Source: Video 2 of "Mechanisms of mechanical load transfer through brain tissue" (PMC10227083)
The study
The authors compress stained, fresh (dead, unfixed) human and porcine brain samples in a rheometer while filming from below through an inverse microscope, to see how tissue-scale load reaches cells and blood vessels.

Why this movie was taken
It follows a blood vessel and the surrounding brain cells in a cylindrical sample (8 mm diameter) of porcine corona radiata during loading. Methylene blue stains nuclei darkly, neuronal cell bodies more lightly and the surrounding tissue slightly; the camera is monochromatic, so stained structures look dark on grey. The sample is compressed along the viewing axis, so it widens in the image plane. Single panel, 20x objective, field of view about 327 x 245 µm (about 0.5 µm per pixel); no clock or scale bar is visible in the two frames supplied. The text links this video to a test with three cycles of 10% compression; the same vessel was later tested at 20%, and it is unsure which cycles this file covers. Many frames are repeats.

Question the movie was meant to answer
How do the blood vessel and the brain cells around it move when the tissue is compressed, and do they move together?

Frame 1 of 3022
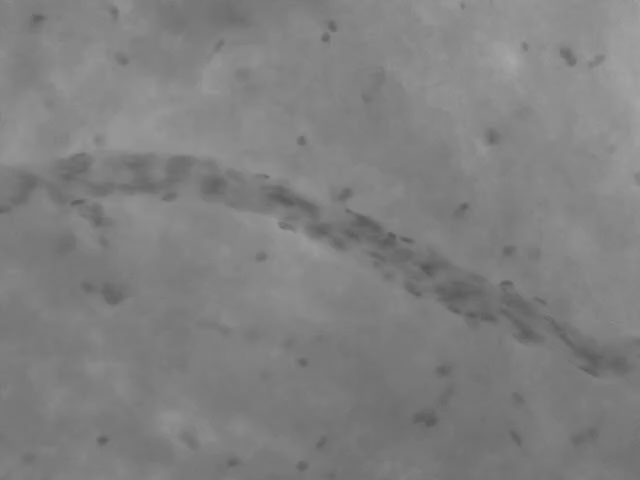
This is a passive piece of white matter: the pig is dead, so the vessel has no driven blood flow and its cells should not respond actively over a test this short. Corona radiata consists mostly of myelinated axons, which methylene blue barely stains, so the cells show mainly as nuclei. The small dark nuclei scattered around the vessel, about 5 µm across, are probably glial, many of them oligodendrocytes. The larger, paler body below the vessel could be a neuron or out-of-focus glia.

The vessel is roughly 20–25 µm wide, too broad for a capillary, so it is probably an arteriole or venule. Many of its crowded nuclei are elongated along its axis, as endothelial nuclei typically are; mural and perivascular cells may account for others. In life, the basement membrane and astrocyte endfeet link such a wall to the surrounding tissue.

Compression along the viewing axis will push the soft, nearly incompressible tissue outward. If the vessel is firmly attached, it and neighbouring nuclei should move together; a stiffer or loosely held vessel could slip or lag. Here the vessel is continuous and gently curved, with no obvious gap from the tissue. This is probably near the unloaded state, but one frame cannot establish the load.

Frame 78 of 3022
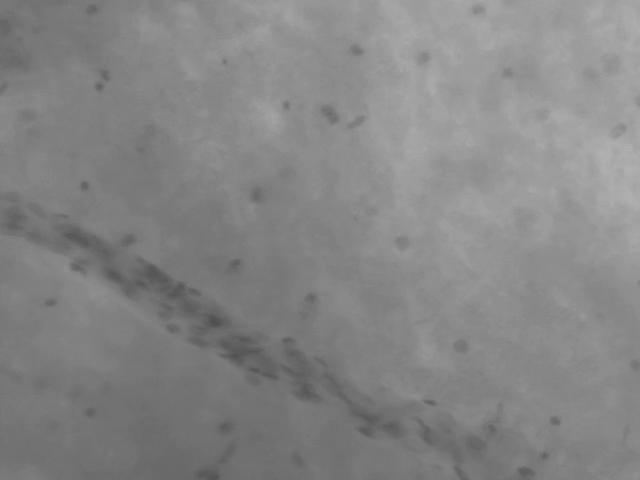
The parenchyma is first pushed against a vessel that hardly moves; then the vessel gives way and travels with it. Up to about frame 37, nuclei upstream of the vessel, on the side the motion comes from, shift 6–11 µm toward it, while wall nuclei and the tissue on the far flank move only 1–4 µm. Cells closest to the upstream wall move an intermediate 3–5 µm, so the tissue there is squeezed against the vessel. The far flank waits too, so friction on the plates probably holds that whole block, although stiffness or side branches could also anchor the vessel.

By frame 43 the wall has gone 10–20 µm. The jump is abrupt, as if a grip had broken, though edited playback could exaggerate it. From about frame 49 wall and flanks keep almost the same pace, reaching roughly 105–125 µm and still moving. The upstream tissue keeps its few-micrometre lead over the wall, so the early squeeze is retained. No gap opens, and the vessel turns 3–4° at nearly constant length, which favours a vessel still tied to its surroundings.

Nuclear spacing shortens along the motion by several percent, whereas uniform outward widening would stretch it; uneven friction or recoil could explain this, and whole-sample sliding may add distance. Farther along, the vessel appears to branch.

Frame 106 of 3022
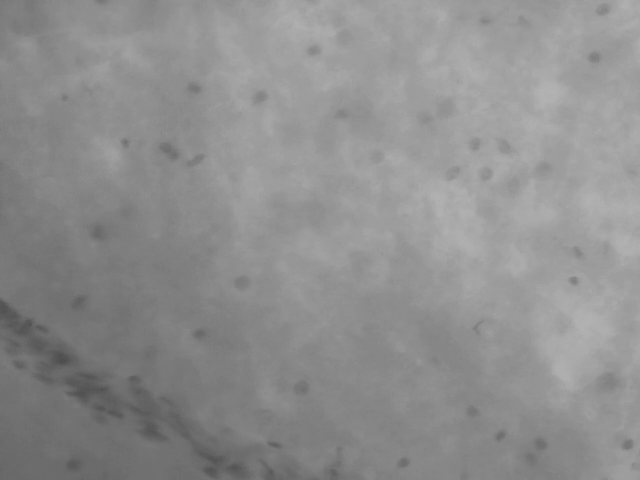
The tissue keeps sliding the same way, carrying the vessel and surrounding cells about another 80–85 µm without a clear stop, so much of the vessel leaves view while new, probably glial, nuclei enter. Vessel-wall nuclei and neighbours on both sides differ by only 1–3 µm, and no gap opens, which again favours a vessel bound to its parenchyma.

Strain remains small: nuclear spacing shortens by about 2% along the motion, with a similarly slight shear across it. Uniform widening under 10% compression would stretch spacing by about 5% and shift even the rim by only about 0.2 mm, roughly the total of both moves if they are aligned. Whole-sample sliding or recoil therefore remains plausible.

One small dark body beside the vessel seems to break the pattern: it hardly moves at first, falls about 25 µm behind, then matches its neighbours' pace. It may be a loosened cell on the cut face, briefly held by the plate, rather than tissue deforming around the vessel.

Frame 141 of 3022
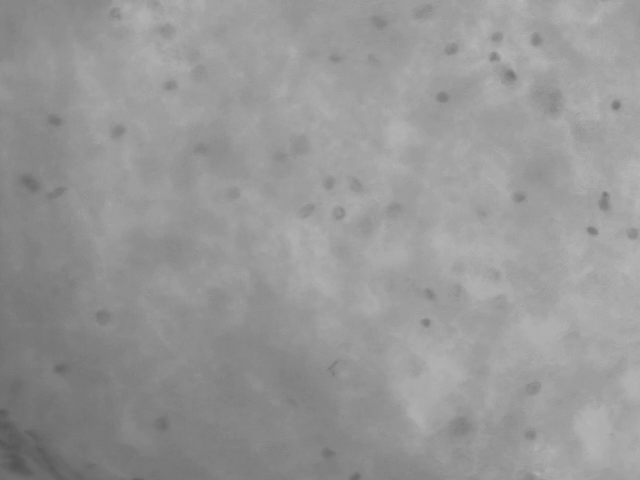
The tissue keeps carrying the vessel and its cells the same way, by about 70–80 µm, and is still moving at the end. The pace looks uneven, but repeated frames could cause that. Only a short stretch of vessel remains in view; its wall nuclei stay within a few micrometres of the nearest parenchymal nuclei and no gap opens, so the bond appears to hold. No trackable nucleus lags this time.

Nuclei ahead again move slightly less, shortening spacing by 2–3% along the motion, with about 2% shear or turning and almost no change across it. If the three moves are aligned, they total about 260–280 µm, more than the 0.2 mm that uniform 10% widening, or its recoil, gives even at the rim. Whole-sample sliding now looks a likely contributor; a 20% test could reach this distance near the rim, but widening would stretch spacing.

Incoming tissue contains more dark, probably glial nuclei, some paired, beside a larger, diffuse pale body that may be a neuron or out-of-focus cells.

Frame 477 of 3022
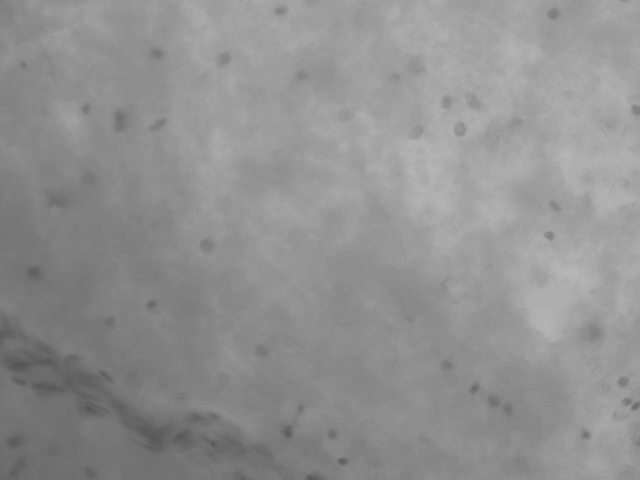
The tissue slows, nearly stops, then reverses, bringing the vessel and its surrounding cells back. Nuclei first go about 65 µm farther the old way, the last few micrometres as slow creep, though repeated frames may lengthen that pause; they then return by about 140 µm and are still moving. A reversal suggests the end of one loading stroke and the start of the next. It weakens one-way sliding as the explanation, but not back-and-forth sliding under the plates.

The tissue deforms more as it returns: the net shift since the last note is roughly 60 µm beside the vessel but 80 µm on the far side, stretching spacing along the motion by about 6%. This undoes earlier shortening, as recoverable strain would. Stretch fits compression better than unloading, but friction could alter that. The return path swings to one side of the outward one, by about 19 µm after 60 µm of return and nearly 30 µm after 140 µm, perhaps from friction or viscoelastic loss.

The vessel reappears continuous, with elongated nuclei and no gap, so it probably stayed attached.

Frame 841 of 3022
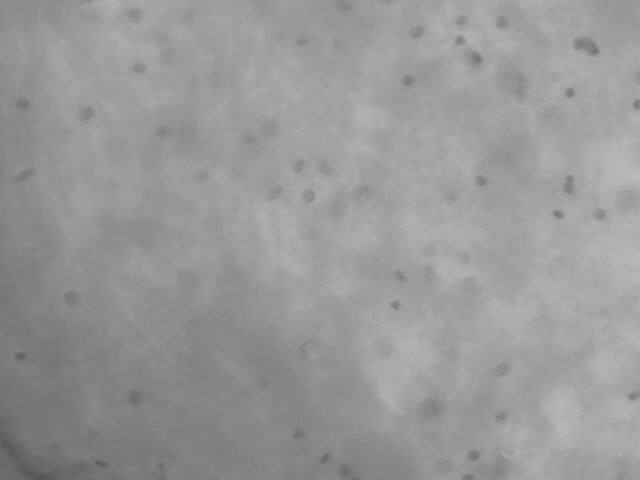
The tissue finishes one stroke, rests, then reverses again, as expected if the load is cyclic. It returns about 65 µm more, slows to creep of a few micrometres (possibly prolonged by repeated frames), then carries its cells outward by about 140 µm beside the vessel and 155 µm on the far side. Even combined with the earlier return, recovery covers only about 200 of the 320–355 µm first travelled. Slow viscoelastic recovery or slipped footing on the plates could explain the shortfall.

Nuclear spacing along the motion stretches about 4% on the return, then shortens about 10% going out. Its repeated link to direction favours largely recoverable deformation over rigid sliding alone.

As the new stroke starts, nuclei below the vessel move about 18 µm, those just above it 20–25 µm and distant ones about 35 µm. Wall nuclei move much like the lower flank, with no gap, so the vessel seems to ride within a strain gradient. One stretch looks more sharply bent, perhaps accommodating shortening, before most of the vessel leaves view.

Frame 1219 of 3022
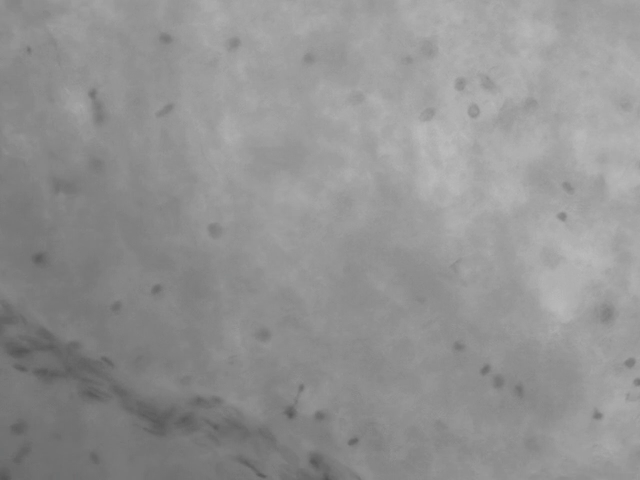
The tissue completes its second outward stroke, rests and starts back, again carrying the vessel with it. Nuclei go about 75–80 µm farther, fast then as a slow creep, and nearly stop, though repeated frames may lengthen the pause. They then return by roughly 170 µm, still moving quickly when last seen.

With the earlier part, this outward stroke totals about 215–230 µm, close to the preceding return but well short of the first 320–355 µm. The shortfall therefore arose mainly in the first stroke, fitting the conditioning known from cyclic tests of brain tissue [PMC8415910], or initial slip on the plates.

Compared with the last note, nuclei near the vessel have moved about 78 µm and distant ones 95–100 µm, stretching spacing by about 8%, so deformation again follows direction. The return path is again offset, but by only about 10–13 µm, less than half the first cycle's, so friction or viscoelastic loss seems to fall after the first stroke.

The vessel reappears continuous, with crowded elongated nuclei, similar width and no obvious gap, which favours intact attachment.

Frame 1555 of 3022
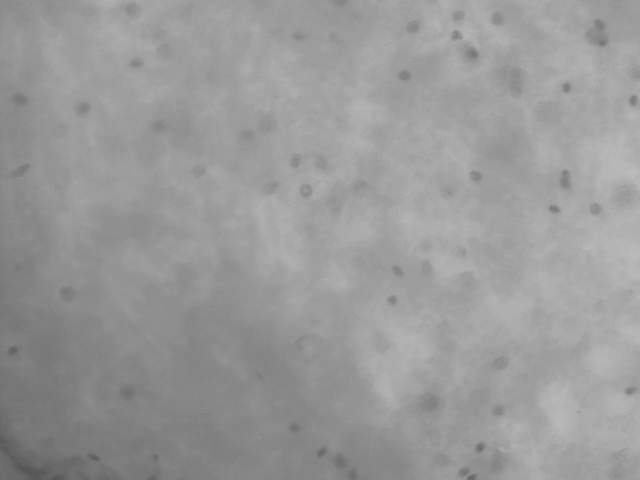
The tissue finishes its second return, rests, then starts a third outward stroke, matching the three-cycle test. Nuclei come back about 30–35 µm more, slow to a few micrometres of creep and stop, then move outward by about 115 µm near the vessel and 130 µm on the far side. The completed return totals about 205 µm, close to the previous 200 µm and the preceding 215–230 µm outward. This supports a large first-stroke shift followed by a nearly repeatable response, whether from tissue conditioning or settling on the plates.

Nuclear spacing first changes little, then ends about 7–8% shorter along the motion. As the stroke begins, wall nuclei and the flank below them both move about 10–13 µm, cells just upstream of the wall 15–19 µm and distant ones 25–28 µm. The vessel therefore starts as one block with its downstream flank while upstream tissue presses toward it, a milder repeat of the first stroke's start. No gap is visible, and the moving tissue carries the wall along without clear slip past either flank. The wall's last visible stretch again looks more sharply bent, probably accommodating the shortening.

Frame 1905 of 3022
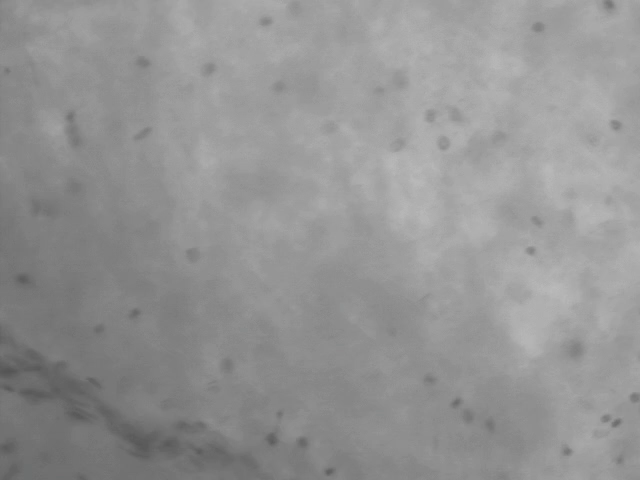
The tissue completes its third outward stroke, rests and starts a third return, again taking the vessel with it. Nuclei move about 85 µm farther, mostly early, then creep a few micrometres and nearly stop, though repeated frames may lengthen the rest. The whole stroke totals about 200–215 µm, close to the last return of 205 µm, so the response stays nearly repeatable after the first stroke.

The nuclei then come back by about 160 µm. For most of this they keep the pace of the earlier returns, but in the last dozen or so frames the motion abruptly becomes more than three times faster and its course turns, to a line with much less drift across the field. Faster playback alone would not turn the path, so the sample may be released in a new way, or the sample or stage moved.

Nuclear spacing shortens by about 3% going out and ends 4–5% longer than at the last note, so strain again follows direction. Before the sudden change the return path is offset by about 7–12 µm, much as in the second cycle and less than in the first.

The vessel reappears continuous and gently curved, without the sharp bend, and most nearby nuclei keep pace with no gap. One blurred body near the wall seems to lag by about 12 µm; if matched correctly, it may lie at another depth, where shear differs.

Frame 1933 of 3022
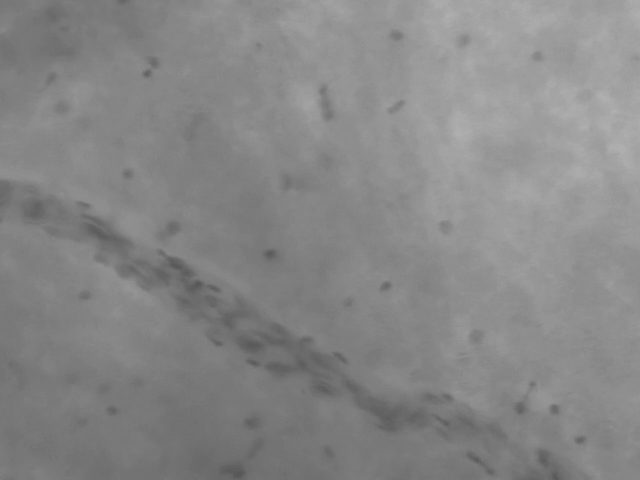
The tissue keeps returning fast, without a visible stop, and this third return now goes well beyond the earlier ones. Its nuclei move another 126–133 µm and are still moving at the end, making about 290 µm so far against roughly 200–205 µm before. The pace stays about three to four times that of the earlier returns.

Most of this motion is shared translation. Nuclei near the vessel move about 126–128 µm and distant ones 130–133 µm, stretching spacing by only about 2–3%, against 5–7% over a similar distance midway through the first two returns. Where the same nuclei can be compared, their spacing is still about 3–4% shorter than at the end of the first return, although they lie some 60 µm farther back. The extra distance therefore looks less like stored strain being released than like the whole sample sliding back, perhaps as the plate lifts, or stage movement.

Wall nuclei stay within about 2–3 µm of the nearest cells on both flanks. The long stretch of vessel now in view is continuous, with no gap or obvious rotation, so even this larger excursion leaves it apparently attached.

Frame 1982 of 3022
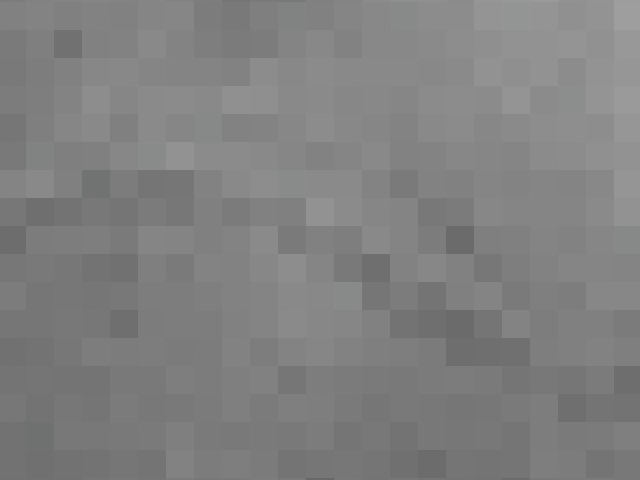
The tissue nears the end of its long third return, still carrying the vessel with it. Nuclei move another 85–90 µm and seem to slow sharply just as the picture turns into coarse blocks. This coarsening is probably an edited transition, so the apparent loss of cells and vessel detail is not biological, and any later motion or stop cannot be read.

The return now totals about 375 µm and leaves the cells within roughly 15–20 µm of where they started, so almost all of the first-stroke offset has been undone. Their spacing has hardly followed: it is about 2% shorter than at the end of the first two returns, although the cells lie 150–175 µm farther back, and within about 4% of the first frame. The offset was therefore mainly translation. Whole-sample sliding that reverses as the load comes off, or stage movement, fits better than slow elastic recovery of strained tissue.

While still sharp, wall nuclei and neighbours on both flanks agree within 2–3 µm, and spacing stretches by about 2%. The vessel enters as a smooth, continuous arch without a gap, apparently still bound to the parenchyma. Dark nuclei clustered beneath it may mark a side branch.

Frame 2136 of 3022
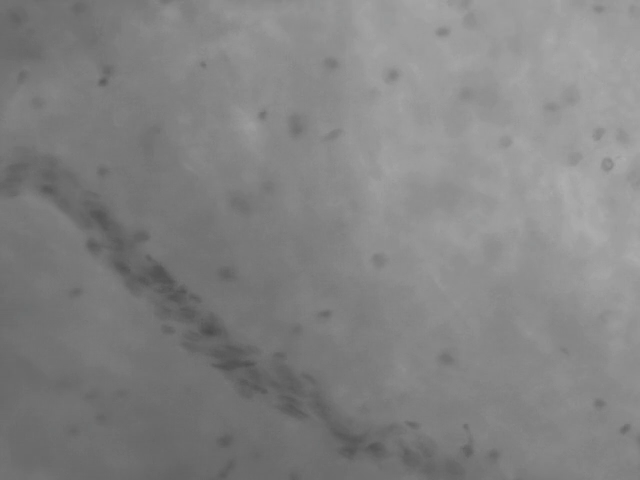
The tissue starts a new outward stroke, which deforms it much more than the earlier ones. When detail returns after the transition, the vessel lies about 50 µm from where it vanished but with almost unchanged spacing, as if time had passed between two tests. The cells first creep about 18 µm, then speed up and are still moving at the end. Along the vessel, wall nuclei travel 110–150 µm, tissue just upstream about 10–15 µm more and distant cells about 165 µm.

Nuclear spacing along the motion shortens by roughly 20–25% in the upstream tissue but about 14% around and below the vessel, and widens 5–9% across it. A switch to the 20% test probably explains the larger strain, but ideal widening would stretch the tissue in all directions. Uneven plate friction or local bulging in depth could cause the shortening.

The wall moves level with its downstream flank, and at the arch even 5–8 µm less, so upstream tissue again presses against a vessel that yields reluctantly; no gap shows. The vessel accommodates this mainly by turning and bending: its oblique stretch rotates 8–11° while changing length by only a few percent, and its smooth arch tightens into a knee.

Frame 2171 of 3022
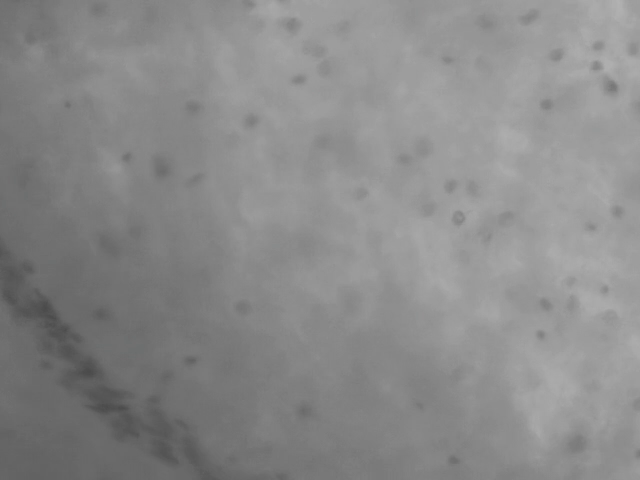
The tissue continues its outward stroke at a steady pace, with no sign of slowing, and keeps deforming. Wall nuclei travel another 60–69 µm along the visible stretch, the nearest cells above 67–72 µm and the most distant about 80 µm. Nuclear spacing along the motion shortens by a further 6% overall, against 2–3% for a similar distance in the first stroke, which still fits a larger imposed load. The shortening is only slightly uneven, about 6% at the level of the vessel and 5% in the upper field, with 2–3% widening across it.

The vessel again turns rather than shortens, probably because its wall is stiffer along its length. The stretch still visible steepens by 3–5° at almost constant length. Wall and nearest cells differ by only a few micrometres with no gap, so attachment appears to survive this larger strain. The tissue now entering contains more scattered, probably glial nuclei.

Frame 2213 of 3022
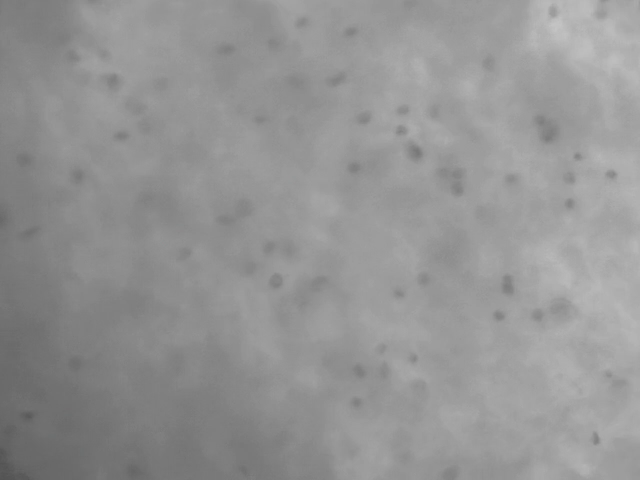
The tissue keeps sliding outward and compacting as the stroke continues. Cells nearest the vessel move 82–88 µm, mid-field cells 93–99 µm and the most distant about 105 µm. The pace is nearly steady except for one double-sized step, which could be missing frames rather than a surge.

Nuclear spacing shortens by 7–8% along the motion and widens by only 1–2% across it, with little net turning this time. If the tissue is nearly incompressible, it must thicken locally or bulge in depth, which overall compression makes hard to explain without uneven plate friction. Cells near the vessel have now moved about 280 µm and distant ones 340–350 µm, with no slowing, so this stroke should exceed the first.

Only a corner of the vessel remains, still beside its neighbouring cells without an obvious gap, so attachment is barely tested here. The entering small nuclei, some clustered or paired, are probably oligodendrocytes or other glia. The larger pale body beside them, perhaps a neuron, resembles the one noted at frame 141, suggesting the tissue retraces that path.

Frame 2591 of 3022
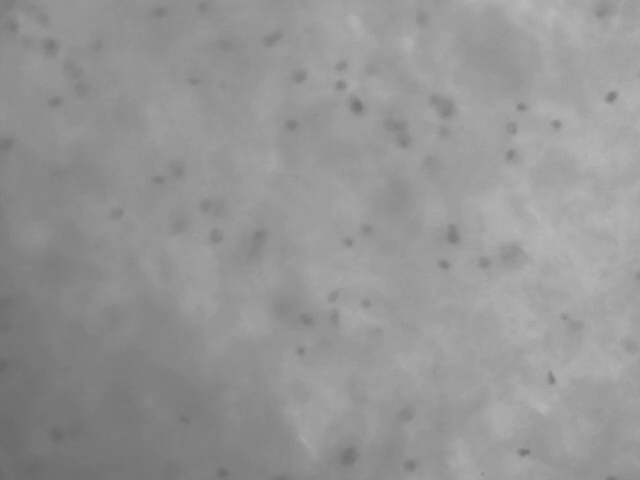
The tissue finishes this larger stroke, rests, then reverses, as in the earlier cycles. Tracked cells go outward another 135–155 µm, mostly early, creep to a stop and then return by 120–145 µm, still moving fast when last seen. The whole stroke totals roughly 420–500 µm, against 320–355 µm for the first. That fits a 20% test, where ideal widening would give about 0.47 mm at the rim.

Nuclear spacing along the motion shortens by a further 8% in the upper field and 11–12% lower down, then recovers fully on the return. The strain therefore remains uneven but largely recoverable. The return path is offset by more than 30 µm, slightly more than in the first cycle and about three times the second and third, suggesting greater friction or viscoelastic loss whenever a larger load is first applied.

One dark cluster keeps pace going out, then falls about 25–30 µm behind its neighbours on the return. These may be loosened cells on the cut face, held by the plate, or cells at another depth. The vessel is out of view, so its attachment is untested here.

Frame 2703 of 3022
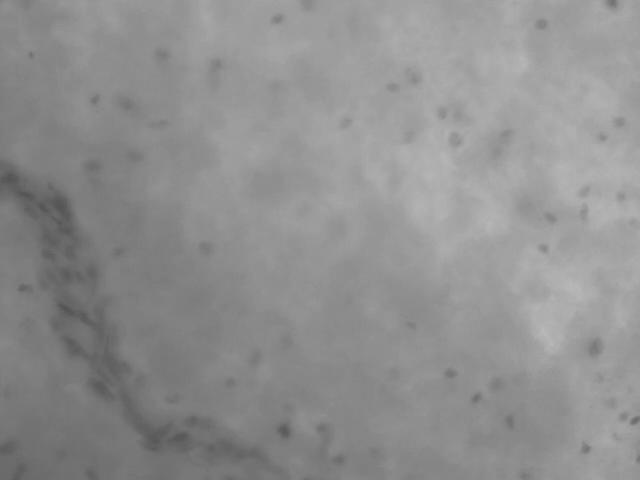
The tissue continues its unloading or recoil-like return and brings the vessel back into view. It moves steadily at first and slightly more slowly at the end, without stopping. Cells well beyond the vessel travel another 120–140 µm, making about 245–285 µm so far, a little over half of the outward stroke.

Nuclear spacing stretches about 13% along the motion and narrows by perhaps 3% across it, more than on the 10% returns. Much of the large stroke's shortening is therefore being undone, which favours recoverable deformation over rigid sliding.

Once visible, the wall nuclei advance about 18–28 µm, least at the upper bend, while cells just ahead move nearer 25–33 µm and distant ones about 40 µm. No gap shows, but the tissue ahead is now drawing away from the vessel it was pressed against. The vessel is continuous but still sharply kinked, with many wall nuclei oblique to its axis, probably because the surrounding tissue remains shortened. Its narrow stretch just before the lower knee was already there before this large stroke, so it is probably part of the vessel's own shape rather than a new pinch.

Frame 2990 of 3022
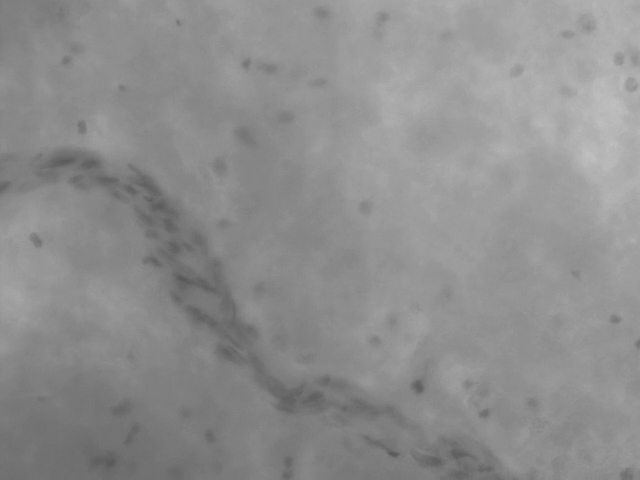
The tissue finishes its unloading-like return by decelerating into creep, much as a viscoelastic solid would, though repeated frames may exaggerate the slowing. Cells below the vessel travel about 61–66 µm and distant ones 88–94 µm. That brings the latter to roughly 335–380 µm of their 420–500 µm outward path, so recovery is still incomplete.

Nuclear spacing along the motion stretches about 8% in the upper field and 13–15% at the level of the vessel, undoing more of the shortening. The vessel again responds by turning: its oblique stretch swings back 8–11° at almost constant length, and its upper bend opens into an arch.

Its lower wall moves 64–72 µm, in step with neighbouring cells, but its upper bend moves only 45–50 µm while the tissue just ahead goes about 70–75 µm. A blurred nucleus there ends nearly 40 µm from a wall nucleus that was about 12 µm away. No open gap shows, so strong local stretch, sliding along the wall or shear between depths could all explain this; secure attachment cannot be assumed at the bend.

The narrow stretch before the lower knee remains, as it was before the large stroke, so it is probably the vessel's own shape.

